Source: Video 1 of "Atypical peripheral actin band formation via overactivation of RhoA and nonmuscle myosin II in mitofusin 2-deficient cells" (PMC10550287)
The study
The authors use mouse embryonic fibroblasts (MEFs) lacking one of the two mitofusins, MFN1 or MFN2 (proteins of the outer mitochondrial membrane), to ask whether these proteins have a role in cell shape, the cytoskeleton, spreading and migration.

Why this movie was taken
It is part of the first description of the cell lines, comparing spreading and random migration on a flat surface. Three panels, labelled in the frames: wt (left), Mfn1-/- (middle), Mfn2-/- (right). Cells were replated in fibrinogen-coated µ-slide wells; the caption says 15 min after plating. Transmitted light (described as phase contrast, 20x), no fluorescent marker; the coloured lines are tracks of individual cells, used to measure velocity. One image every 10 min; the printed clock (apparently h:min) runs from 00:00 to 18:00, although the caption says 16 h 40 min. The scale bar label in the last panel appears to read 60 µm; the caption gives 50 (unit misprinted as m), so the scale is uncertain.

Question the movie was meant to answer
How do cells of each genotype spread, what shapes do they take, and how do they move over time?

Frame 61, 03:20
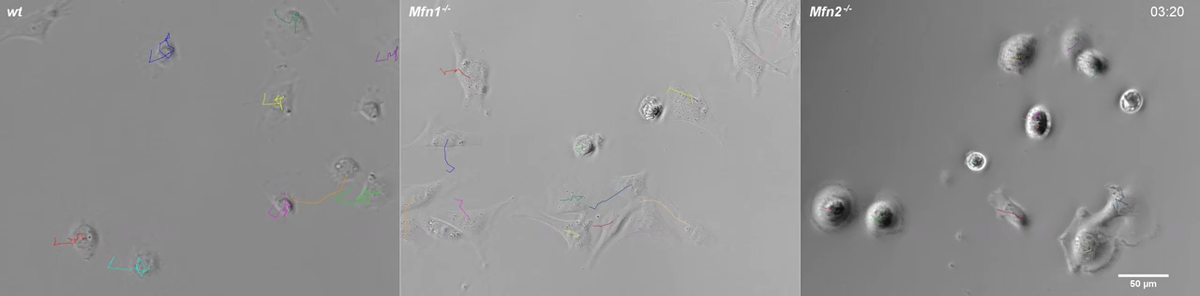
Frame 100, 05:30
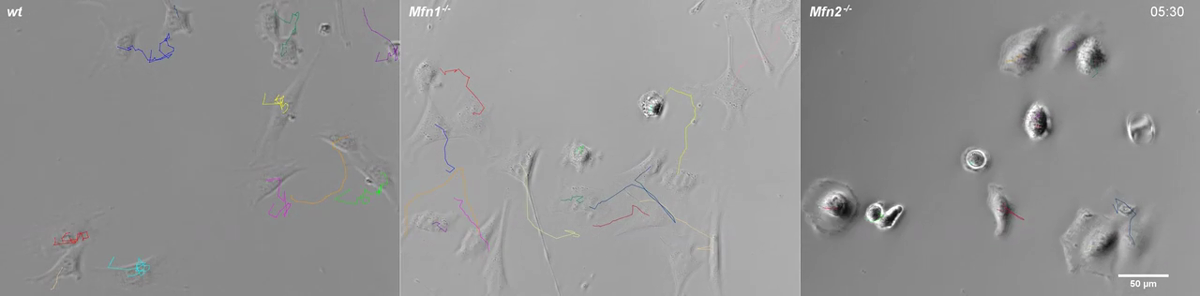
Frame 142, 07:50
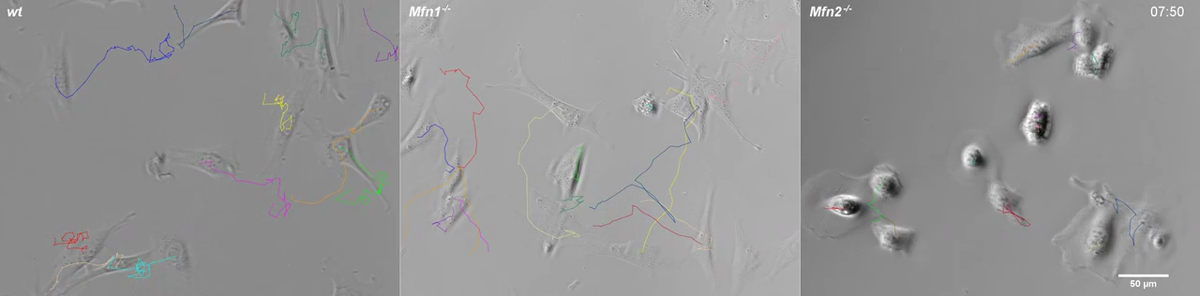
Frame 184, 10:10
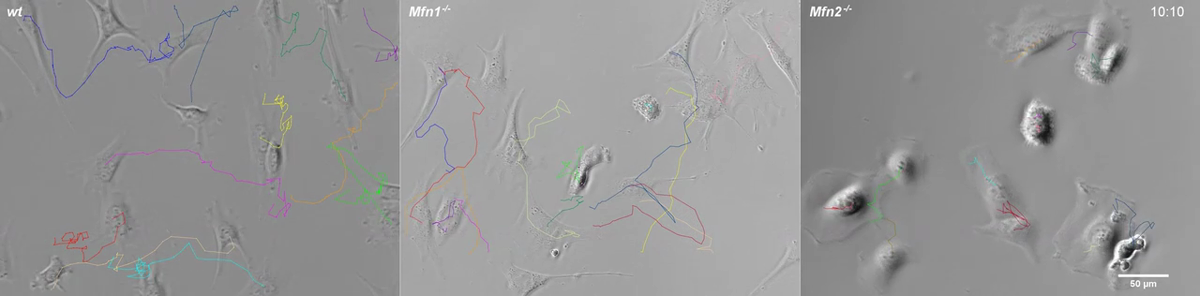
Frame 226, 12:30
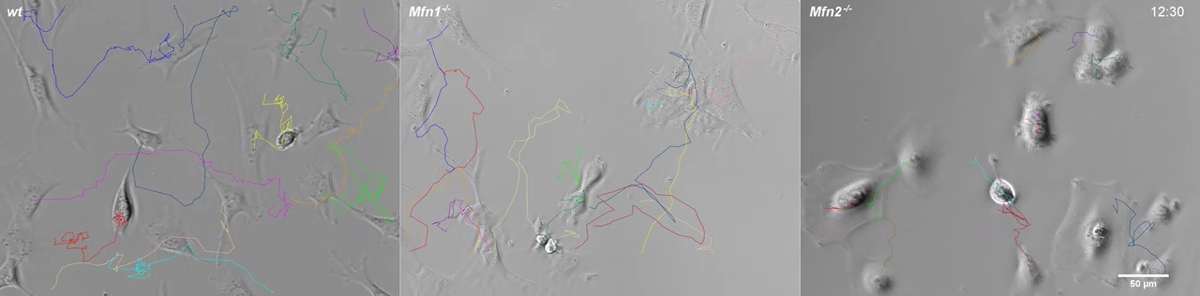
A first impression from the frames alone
Margin changes from ruffled and circular to smooth, taut concave arcs with parallel lines along one edge. Seen: the margin is wavy and thickened at 04:00-05:30, thin and nearly circular by 06:10-06:40, and from about 11:40 consists of smooth inward arcs between anchored corners. Parallel lines follow the lower edge beside the neighbour. Known: arcs between adhesions are expected where contractile bundles run along a cell edge. Inference: a peripheral actomyosin cable may form in this cell, restraining protrusion and opposing front-rear polarity. This is a more specific explanation of the round, immobile shape than generally unreliable polarity.

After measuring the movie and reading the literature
Round cell edge becomes taut, inward-curved arcs
One fibroblast lacking mitofusin 2 spreads as a ruffled disc and hours later has smooth straight or inward-curving edges, but normal fibroblasts in the same movie have equally deep inward curves, so this is ordinary edge shape, and the contractile actin band offered as explanation is already the paper's main result.

In the Mfn2-/- panel one cell at the left border spreads as a disc with a thick wavy rim, thins to a near-circular lamella by about 06:40, and later has smooth edges between corners. Its upper margin goes from bulging outwards (depth/chord +0.26, +0.19) to curving inwards (-0.15 at 08:40), then is shallow. The change is real but starts three to four hours earlier than reported. The lower side straightens and is not shown to be concave; its 'parallel lines' are mostly one edge line. A clearer pair runs along the right-hand edge late, where straight lines also cross the lamella. Ruffled-to-smooth is a visual judgement; my roughness measure did not show it.

The tests that the cable claim needs, an actin or myosin marker, cutting, and arc frequency at equal area, are absent or were not possible here. The one that could be approached went against specificity: two cleanly traced wild-type edges are deeper (-0.21, -0.28) than any value for this cell, and a rough unblinded count at one frame gave clear concave edges in 3 of about 12 mutant and at least 4 of about 11 wild-type cells. A second mutant cell in this movie also turns concave, as does at least one in Video 7; three other movies are too faint.

A contractile bundle along such edges is likely from known biology: these arcs carry non-muscle myosin II in other cells. The source paper stains a peripheral actin and pMLC band in Mfn2-null cells, ties it to RhoA and myosin, and reverses it or its effects with inhibitors and knockdowns. The proposed explanation is therefore its main result. But concave arcs are not the same as that band: wild-type cells with active MLCK plus Rho activator have deep concave sides, low circularity and no significant rise in the band rate, and rescued mutant cells still show concave, actin-lined edges.

The causal part, that the cable explains the round, immobile shape, is not supported by this cell, which is roundest before any arc and angular afterwards. Its arcs also arise where two daughters of a neighbouring division retreat, so contact may shape them; that is one cell, untested.

What remains is timing: disc first, arcs hours later, in two of two mutant cells followed, against a text that reports no concave edges during spreading. It is a small addition without a marker or a matched wild-type comparison.

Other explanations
1) Mutant-specific PAB (about 0.25): evidence above. 2) Neighbour-shaped edge (about 0.35 as a contribution, not exclusive): the upper arc first appears where the upper daughter of the adjacent division backs away (f139-195) and ends at it; the lower edge straightens as the lower daughter leaves (f158-195). Against: a Video 7 cell isolated in its field forms arcs. Untested: 1 cell with 2 departing neighbours, no statistics. 3) Passive membrane or cortical tension between fixed adhesions without a thick bundle (about 0.15): not excluded by transmitted light; against, line pairs on the right edge. 4) Optical artefact: about 0.05 for the arcs; about 0.5 for the lower-edge 'parallel lines', since contrast optics draw a doublet at an edge and only one main line is measured. Track overlays cross the right end of the lower edge.

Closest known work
PMC10550287 (source; passages and figures opened): same cells, peripheral actomyosin band, inhibitor and knockdown tests; differs in fixed-cell actin and circularity rather than live arc onset. PMC8391736 (opened): inward-curved actin arcs between adhesions carrying NM II, R = line tension/surface tension; same geometry, U2OS cells, and arcs form on patterned substrates even without NM IIA, so arcs do not signal myosin overactivation. Not opened, abstracts only: PMC6432717 (circular-to-radial-to-linear actin in confined fibroblasts), PMC4352062 and PMC4812326 (stress-fibre tension). Left as new: only the live timing (disc first, arcs hours later) in 2 mutant cells.

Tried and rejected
Automatic least-cost trace: slipped off the margin, dropped. Roughness as ruffling measure: no separation. Control edges in a check: overlays show clean traces only for wt A (-0.214) and wt C (-0.277), and roughly for Mfn1 A (-0.114); wt B (-0.040) is a partial edge; wt D (-0.084) and Mfn2 'red' (-0.140) leave the edge at one end; wt E, Mfn1 B, Mfn1 C and Mfn2 lower right (-0.185) miss the edge, so their values are not used as evidence. The call-31 traces, including wt -0.141, Mfn1 +0.081 and the lower-right cell, had no overlay check; the lower-right change is also plain by eye. Whole-cell circularity: cell clipped. Not done: arc frequency at matched area, blinded scoring, inhibitor panels of Video 7.

